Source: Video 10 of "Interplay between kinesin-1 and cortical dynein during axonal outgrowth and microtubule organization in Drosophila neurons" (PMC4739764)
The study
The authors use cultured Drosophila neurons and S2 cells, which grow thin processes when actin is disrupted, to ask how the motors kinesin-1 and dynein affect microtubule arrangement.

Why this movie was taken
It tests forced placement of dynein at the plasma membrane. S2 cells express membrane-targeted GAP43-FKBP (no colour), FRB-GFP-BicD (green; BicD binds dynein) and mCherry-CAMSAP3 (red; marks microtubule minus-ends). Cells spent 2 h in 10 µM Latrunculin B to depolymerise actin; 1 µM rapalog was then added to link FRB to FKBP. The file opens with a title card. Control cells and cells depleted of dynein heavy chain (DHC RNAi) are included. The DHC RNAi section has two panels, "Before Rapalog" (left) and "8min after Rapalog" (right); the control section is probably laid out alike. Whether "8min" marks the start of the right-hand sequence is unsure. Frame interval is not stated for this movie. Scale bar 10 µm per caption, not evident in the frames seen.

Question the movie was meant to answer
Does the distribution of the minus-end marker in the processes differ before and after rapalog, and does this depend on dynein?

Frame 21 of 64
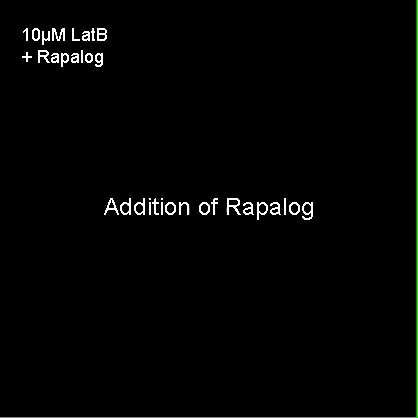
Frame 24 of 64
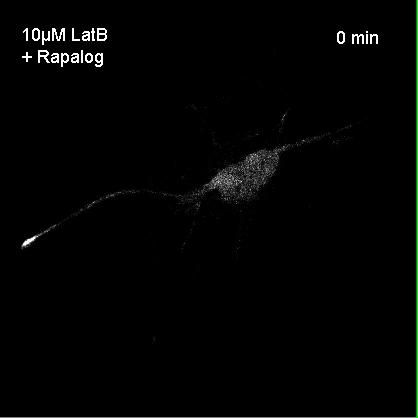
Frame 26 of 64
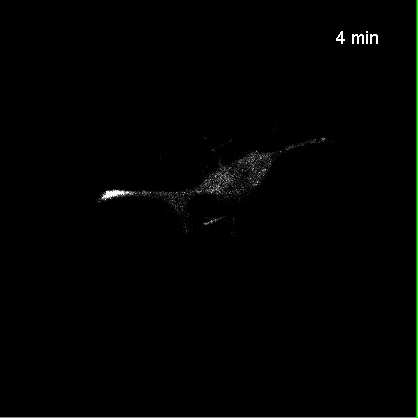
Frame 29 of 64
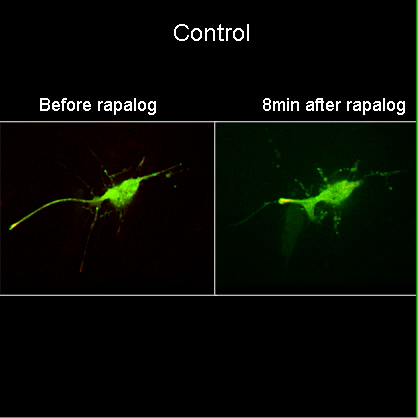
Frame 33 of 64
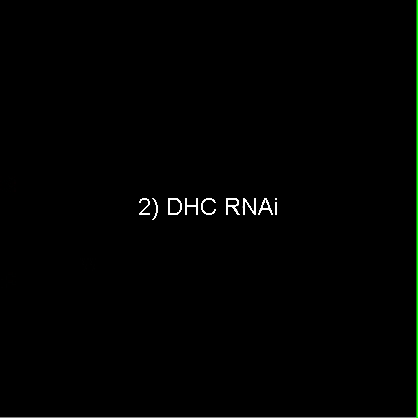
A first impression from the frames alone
Processes of one cell withdraw at different times after a single rapalog addition. Seen: the long process makes most of its retreat between 2 and 4 min, while the opposite process still carries CAMSAP3 far out at 4 min and loses it by 6 min. Inference: rapalog should reach both at about the same time, so the offset suggests each bundle has its own threshold. Candidate causes are the number of tethered dyneins per length, kinesin-1 opposition, bundle thickness or mixed polarity. The sudden fast phase after a slow start looks more like a tug-of-war tipping over than a graded response, although 2 min sampling cannot show this directly.

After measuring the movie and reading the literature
Two microtubule bundles withdraw minutes apart in one cell
In the one fly cell shown, after dynein was tethered to the membrane, two microtubule bundles made their biggest inward move in different two-minute intervals, but whether they also started at different times cannot be told.

The tests this claim needs most cannot be run here: no second rapalog control cell, no frames between the 2 min points, and no BicD, kinesin or polarity record during the retreat. One test went against my own earlier reading, as told below.

Actin-free S2 cells hold microtubule minus ends, marked by CAMSAP3, at the tips of their processes. Rapalog ties BicD, and with it dynein, to the membrane. In the one control cell, two bundles can be followed. The long one reached 20.0 µm, then stood at 18.5, 11.1, 8.4 and 8.7 µm at 2, 4, 6 and 8 min, so its main step falls at 2-4 min. The opposite one still filled the middle of its process at 4 min and was gone at 6 min; meanwhile the adjoining soma edge brightened from 0.69 to 1.11 of the rest of the soma. It slid in, then, rather than leaving focus. Membrane threads stayed behind. In the dynein-depleted cell 0 of 3 tips retreated. The staggering of the main step is therefore seen, in two bundles of one cell.

Whether they started apart is open. The opposite tip lost 1.9 µm by 2 min, which first looked like a shared start. But the soma shifted about 0.8 µm the same way, and the remainder equals the pre-drug scatter of 1.1 µm; the distal signal was only about 1.6 SD low at 2 min. The long tip had clearly moved. A later start and a slower start fit equally. Three dim processes do not decide it: one had vanished and returned before the drug, one was already shortening, one is near the detection limit.

A threshold or a tipping tug-of-war goes beyond these data. Gradual rapalog binding or release of an anchor would give the same points.

In Video 9 one LatB washout cell also clears unevenly: the upper long process fell to 0.52 by 10 min, the bottom one was at 1.02. With dynein depleted, 0 of 9 boxes cleared; without washout the main bundles held, though some small boxes dropped. Actin must regrow there, so it is related, not a replicate.

Figure 3H shows this cell and marks only the long process; Figure 3J gives about 0.68 of 122 processes responding. Timing was not found in the text. The nearest paper, PMC9635824, reports fast flow in 86 of 368 neurites after dynein motor recruitment. Uneven response is known; what is left is the stagger within one cell, most likely ordinary variation.

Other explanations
1. Truly different onsets, set per bundle (first reader). For: after soma correction only the long bundle has clearly moved by 2 min; main steps are one interval apart. Against: 2 min sampling, faint opposite bundle with a 1.1 µm scatter, and slight inward shift already by 2-4 min. About 35%; a threshold as the reason for it, about 12%.
2. Tug-of-war tipping. For: the long tip accelerates from 0.75 to 3.7 µm/min. Against: progressive rapalog binding or release of a tip anchor gives the same four points. Not testable here; overlaps rival 1.
3. Mechanical coupling through the soma. For: soma shifts left about 0.8 µm at 0-2 min. Against: it barely moves at 4-6 min (238.5 to 238.7 px), when the opposite bundle leaves. About 5%.
4. Focus, fading or display scaling. For: lower process vanishes at -6 and returns; captions change at frame 26; soma brightness drops at 0-2 min. Against: opposite signal reappears in the soma edge; long tip does not depend on threshold. About 7% for the opposite bundle, under 2% for the long one, open for the dim ones.
5. Uneven drug arrival. Diffusion over about 30 µm takes seconds (inference). About 3%.

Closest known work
PMC9635824 (opened; Sci Adv 2022), nearest: rapalog recruitment of bicaudal-D2 N-terminus or dynein motor to the membrane in vertebrate neurons, CAMSAP3 tracked per neurite. Retrograde flow speeds up; with the motor domain 86 of 368 neurites exceeded 1 µm/min, with density loss and retraction. Same: uneven response among processes. Differs: in the passages read, no comparison of timing among neurites of one cell; mainly actin-intact. What is left as new: staggered main step in two bundles of one actin-free S2 cell.
PMC4739764 (source, opened): same cell, fraction of responders only.
PMC8896832 (opened in passages): cortical dynein gliding microtubules in fly ovary; no process timing.
PMC5345074 (abstract only): collective motors switch direction with number in a model.

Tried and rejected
Own first reading, that all bundles start inward by 2 min: withdrawn, because soma movement accounts for about 0.8 of the opposite tip's 1.9 µm and the rest equals pre-drug scatter. Soma centroid by largest component failed after frame 24 (caught lettering); edges used instead. Focus loss of the opposite bundle: rejected, soma-edge ratio rises from 0.69 to 1.11. Brightness jump at the caption change: present in DHC section (1.06 to 1.94), not in control soma (17.2 to 17.8). Ordering by bundle brightness: no simple relation. BicD against timing: green shown only at still time points, so no test. Process collapse: rejected, GFP threads persist. Absence in LatB-only Video 9: main bundles hold, but small boxes vary.

